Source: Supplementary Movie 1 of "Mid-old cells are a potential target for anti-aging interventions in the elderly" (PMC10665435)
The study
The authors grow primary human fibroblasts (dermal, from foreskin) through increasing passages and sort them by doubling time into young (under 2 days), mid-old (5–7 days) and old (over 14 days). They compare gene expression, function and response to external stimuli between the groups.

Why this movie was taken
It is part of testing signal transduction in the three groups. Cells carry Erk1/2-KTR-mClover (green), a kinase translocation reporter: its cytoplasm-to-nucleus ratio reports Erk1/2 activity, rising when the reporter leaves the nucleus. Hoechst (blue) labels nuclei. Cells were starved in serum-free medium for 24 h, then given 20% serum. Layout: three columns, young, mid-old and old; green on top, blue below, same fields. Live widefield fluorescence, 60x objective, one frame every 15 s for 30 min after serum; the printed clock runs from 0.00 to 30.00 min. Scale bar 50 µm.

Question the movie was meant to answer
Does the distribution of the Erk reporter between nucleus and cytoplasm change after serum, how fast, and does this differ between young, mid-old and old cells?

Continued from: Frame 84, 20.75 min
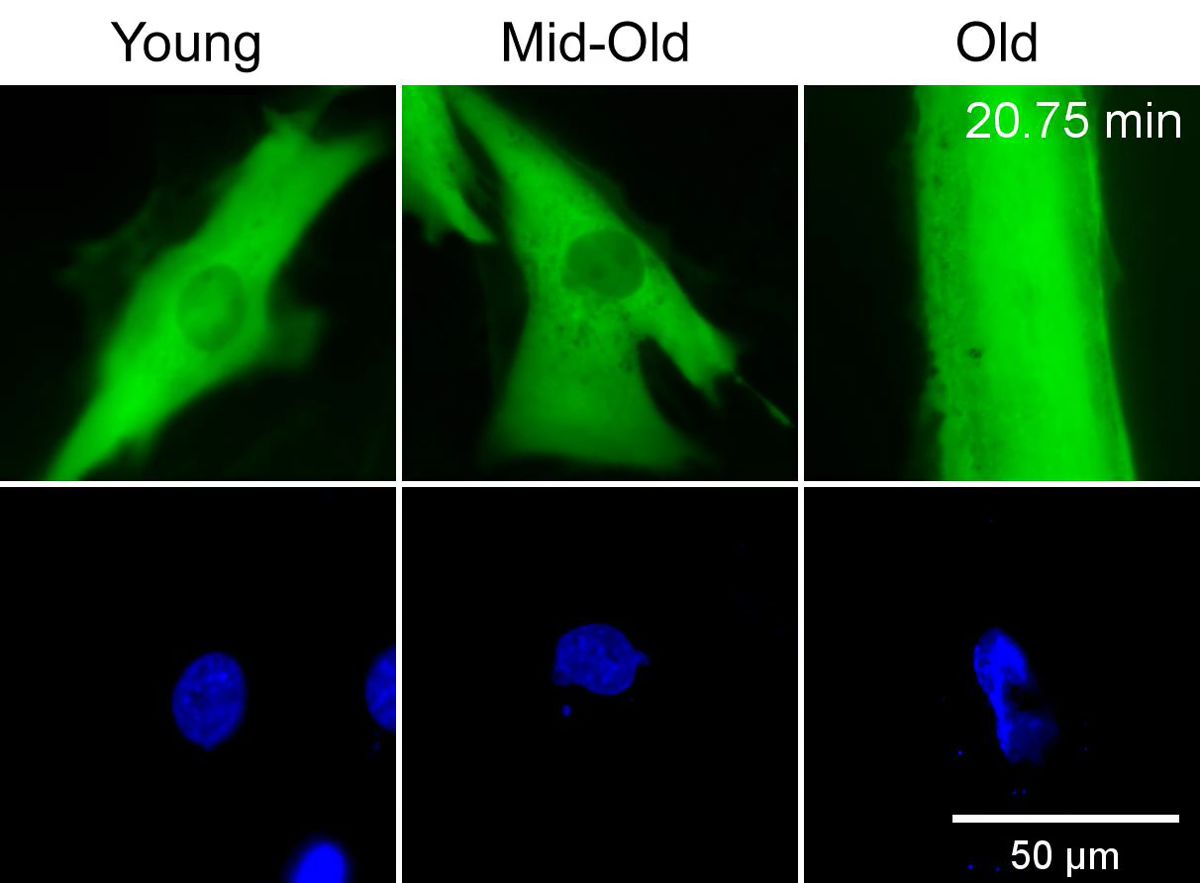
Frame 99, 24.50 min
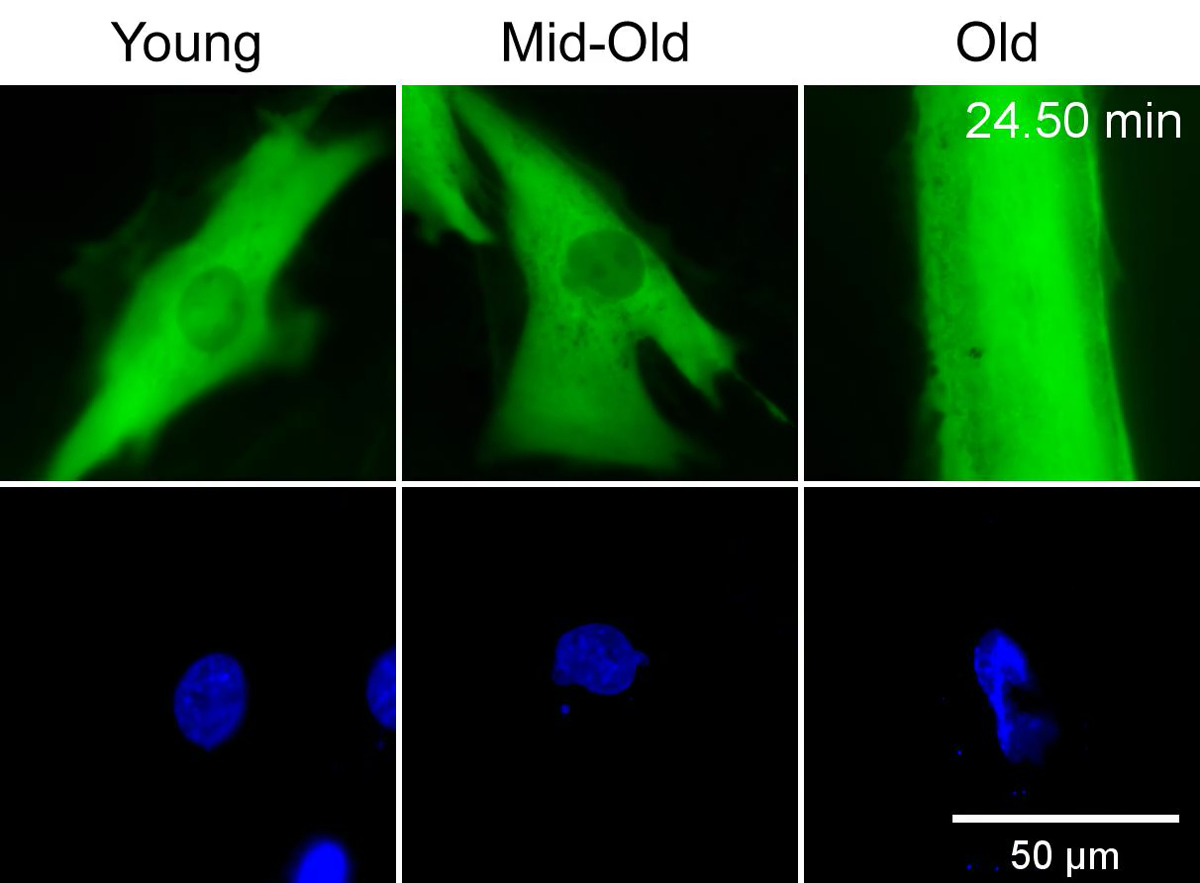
Erk signalling remains sustained at 24.5 min, about 17 min after export first became visible. The KTR stays depleted from the young and mid-old nuclei, with neither net re-entry nor clear further loss. Continuing kinase activity probably keeps re-phosphorylating reporter as phosphatases reset it, so the plateau is likely an active balance rather than trapped reporter, though only blocking MEK or Erk would test that.

The young cell's brightness rises and falls in nucleus and cytoplasm together, which supports the earlier view that its jump near 20 min was optical. The mid-old cell dims modestly throughout, probably through bleaching, while its nuclear contrast persists.

The old cell still shows no depletion matching its Hoechst-stained nucleus. Delay alone is becoming a less likely explanation, but thickness and brightness could still hide weak export.

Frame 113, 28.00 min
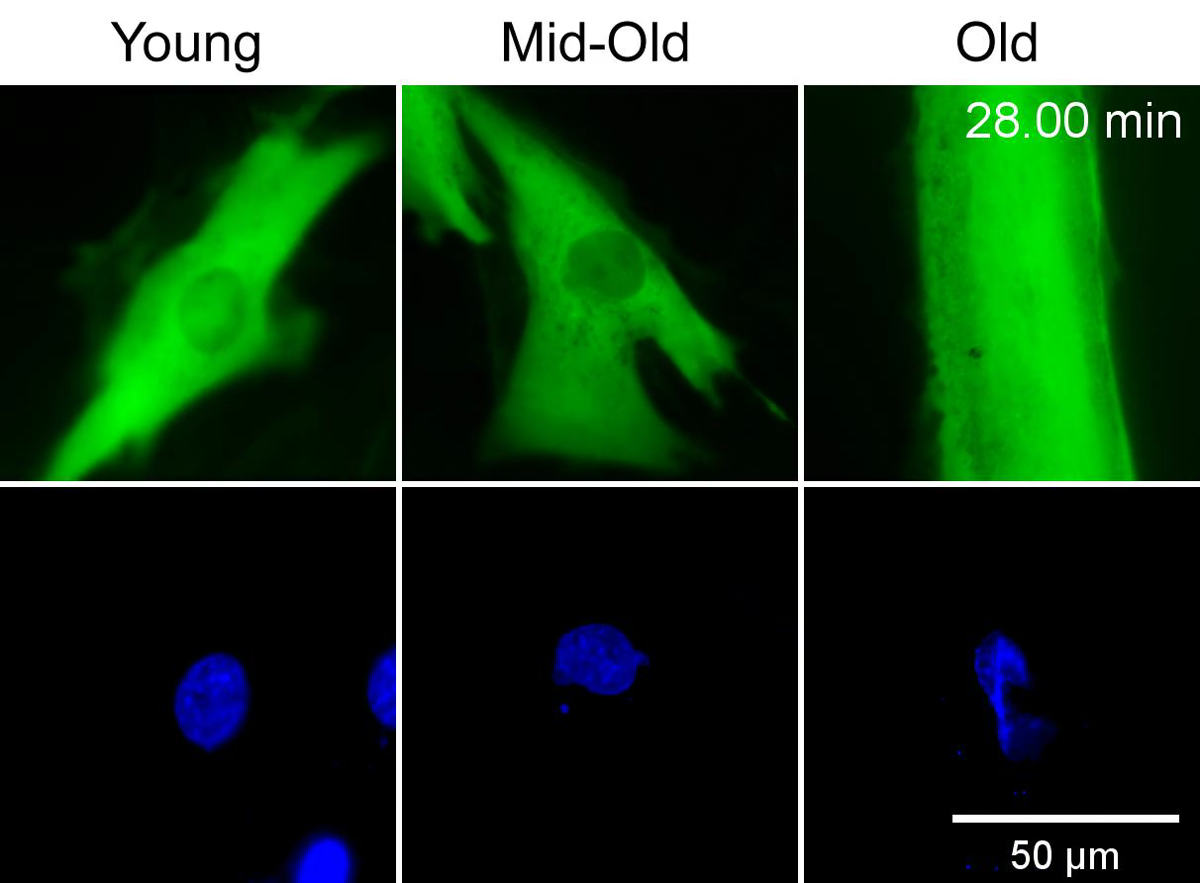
Erk signalling still holds most of the reporter out of the nucleus at 28 min, about 20 min after export first became visible. The young nucleus remains a KTR-depleted oval with no clear change. The mid-old nucleus also stays depleted, but its contrast has begun to soften: since 24.5 min its cytoplasm has dimmed by a few per cent while nuclear KTR has held steady. Uniform bleaching should dim both compartments in proportion, and the Hoechst edge stays sharp, so a small net return of reporter is the likelier reading. Phosphatases or negative feedback may be starting to pull Erk activity down in this cell. In another cell type, EGF-driven KTR export also reached a plateau by about 20 min and then declined slowly (PMC11871455). The shift is small, and the movie cannot exclude uneven bleaching.

In the old cell, the KTR and the Hoechst signal both fall faster than before between about 26 and 28 min, in both lobes of its irregular nucleus. The joint drop suggests illumination or a small focus change rather than loss of DNA. Even with its central band less bright, no nucleus-shaped depletion appears. This adds some weight to a weak or absent response, although overlying cytoplasm could still conceal modest export, and one cell cannot represent its age group.

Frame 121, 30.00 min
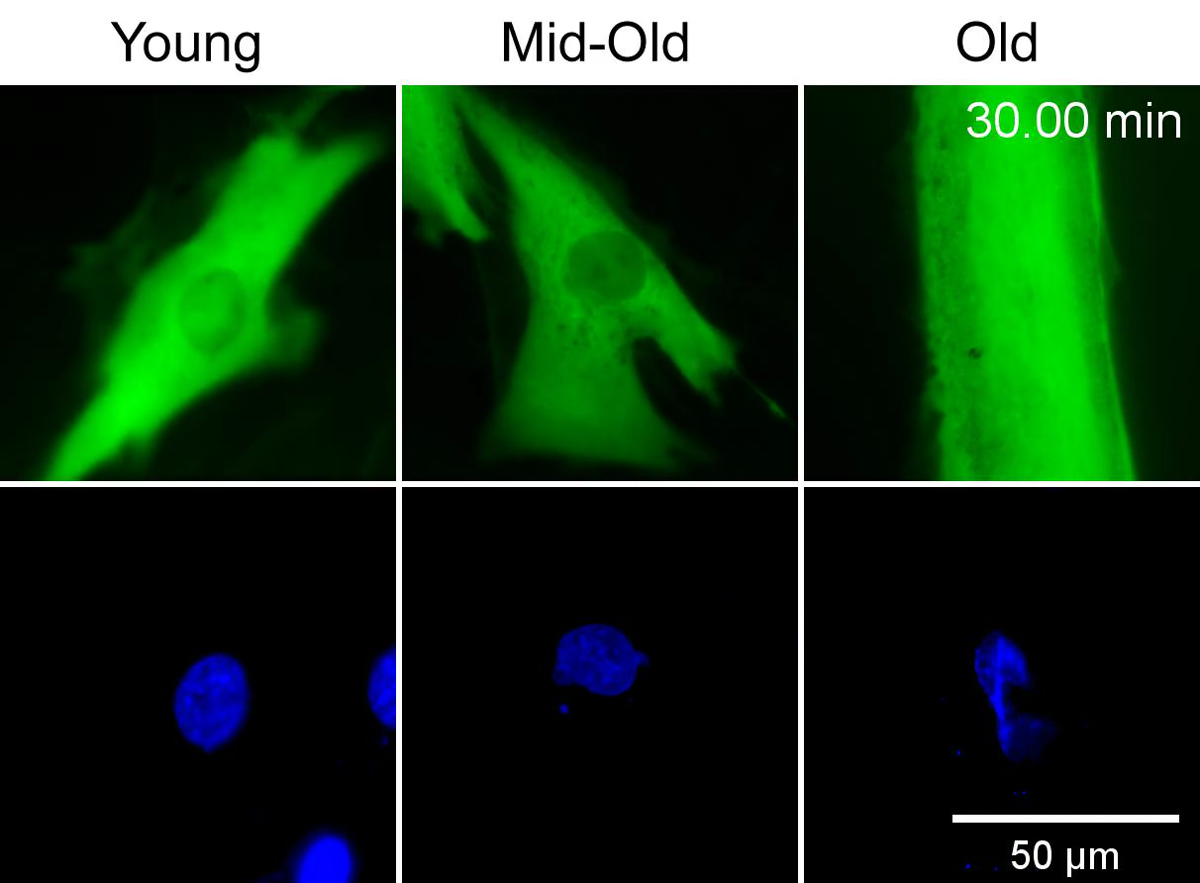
Erk signalling ends the half hour still elevated in the young and mid-old fibroblasts, whose nuclei remain KTR-depleted. The young nucleus keeps a darker rim and brighter middle, and its contrast softens too slightly to claim re-entry. The mid-old cell has given back about a fifth of its shift since 19–20 min: its cytoplasm has dimmed more than its nucleus, which even bleaching should not do. Some reporter is therefore probably returning as phosphatases or feedback lower Erk activity. Overall, export began at about 5 min, was visible by 7–8 min, was half complete at about 9–10 min and was largely complete by about 15 min, with similar timing in both cells. Neither has returned to its starved state. The projection at the young cell's end, absent at 10 min, has spread into a broader, ragged sheet.

The old cell never shows depletion over its Hoechst-stained nucleus; relative to the rest of its bright band, the nuclear region changes by only about 3%, without a nuclear outline. In other studies, senescent fibroblasts have shown weakened growth-factor signalling (PMC5519021), active Erk held in the cytoplasm, and reduced nuclear transport (PMC8257587). Weak signalling or impaired transport of the reporter itself could act here, but cell thickness still leaves modest export possible. Deciding would need nucleus-to-cytoplasm ratios across many cells and a direct measure of phosphorylated Erk.

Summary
Serum growth factors signal through Ras, Raf and MEK to activate Erk1/2, which phosphorylates the KTR and tips its continuous nuclear shuttling toward export. At 0 min, the starved young and mid-old fibroblasts hold the reporter in the nucleus, consistent with low Erk activity, and no net export is visible through 4 min. Receptor and kinase activation probably begin earlier, with reporter phosphorylation and transport adding a lag.

At about 5 min export begins to outpace import in both cells, and by 7–7.75 min the mid-old nucleus is a dimmer disc with the shape of its Hoechst nucleus and the young nucleus a faint oval. The shift is half complete at about 9–10 min and about 90% complete by 14–15 min. The young cell then holds its plateau to 30 min, while the mid-old cell gives back about a fifth of its shift after 19–20 min. Erk therefore probably stays active against phosphatases, with feedback perhaps starting to lower it in the mid-old cell, although a limited reporter range could hide changes in kinase activity. The young cell also grows a thin projection from its forked end after about 13 min. The old cell never shows nucleus-shaped depletion, while both of its signals fade.

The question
The movie answers partly. Yes, the reporter moves from nucleus to cytoplasm in the young and mid-old cells: it is nuclear at 0 min, leaving at 7.75 min, and clearly depleted at 15.25, 24.50 and 30.00 min. Onset and half-time are about the same in both. The mid-old cell has the larger contrast (apparent cytoplasm-to-nucleus ratio from about 0.8 to 1.2, against about 0.9 to 1.1 in the young cell), but cell thickness could explain that. The old cell shows no detectable export in any frame, and its nuclear region changes by only about 3% relative to the rest of its bright band, which suggests a weak or absent response. It also shows little nuclear enrichment at the start, so thick cytoplasm may be masking the nucleus and could conceal modest export. With one main cell per group, no unstimulated control and only apparent widefield ratios, the movie cannot establish an age effect.

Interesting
The mid-old nucleus keeps a bleb and a nearby Hoechst-positive body throughout, yet the cell responds to serum. A KTR-bright spot lies about 2–3 µm from this body, displaced in roughly the same direction as the nuclear KTR outline is from Hoechst, so they may coincide. The spot is about 30% brighter than local cytoplasm at 3–6 min but only about 19% by 18 min, as the main nucleus empties. It could be a micronucleus that still imports and exports reporter, or an unrelated aggregate that bleaches (low confidence). Registered two-colour imaging with lamin B1, γH2AX and cGAS staining would test this.

The old nucleus has a notch, and as Hoechst fades a bright ridge emerges. This could be a fold or invagination that alters nuclear transport, but uneven focus or overlapping nuclei are possible (low to moderate confidence). Confocal lamin imaging and an Erk-independent shuttling reporter would separate shape from transport defects.

The old cell's cytoplasm contains Hoechst-channel puncta, many of which fade by 7.75 min. They could be cytoplasmic chromatin, mitochondrial DNA, dye in lysosomes or autofluorescent lipofuscin (identity unknown). Unstained controls, DNase treatment, and LAMP1, TFAM and histone markers would distinguish these.

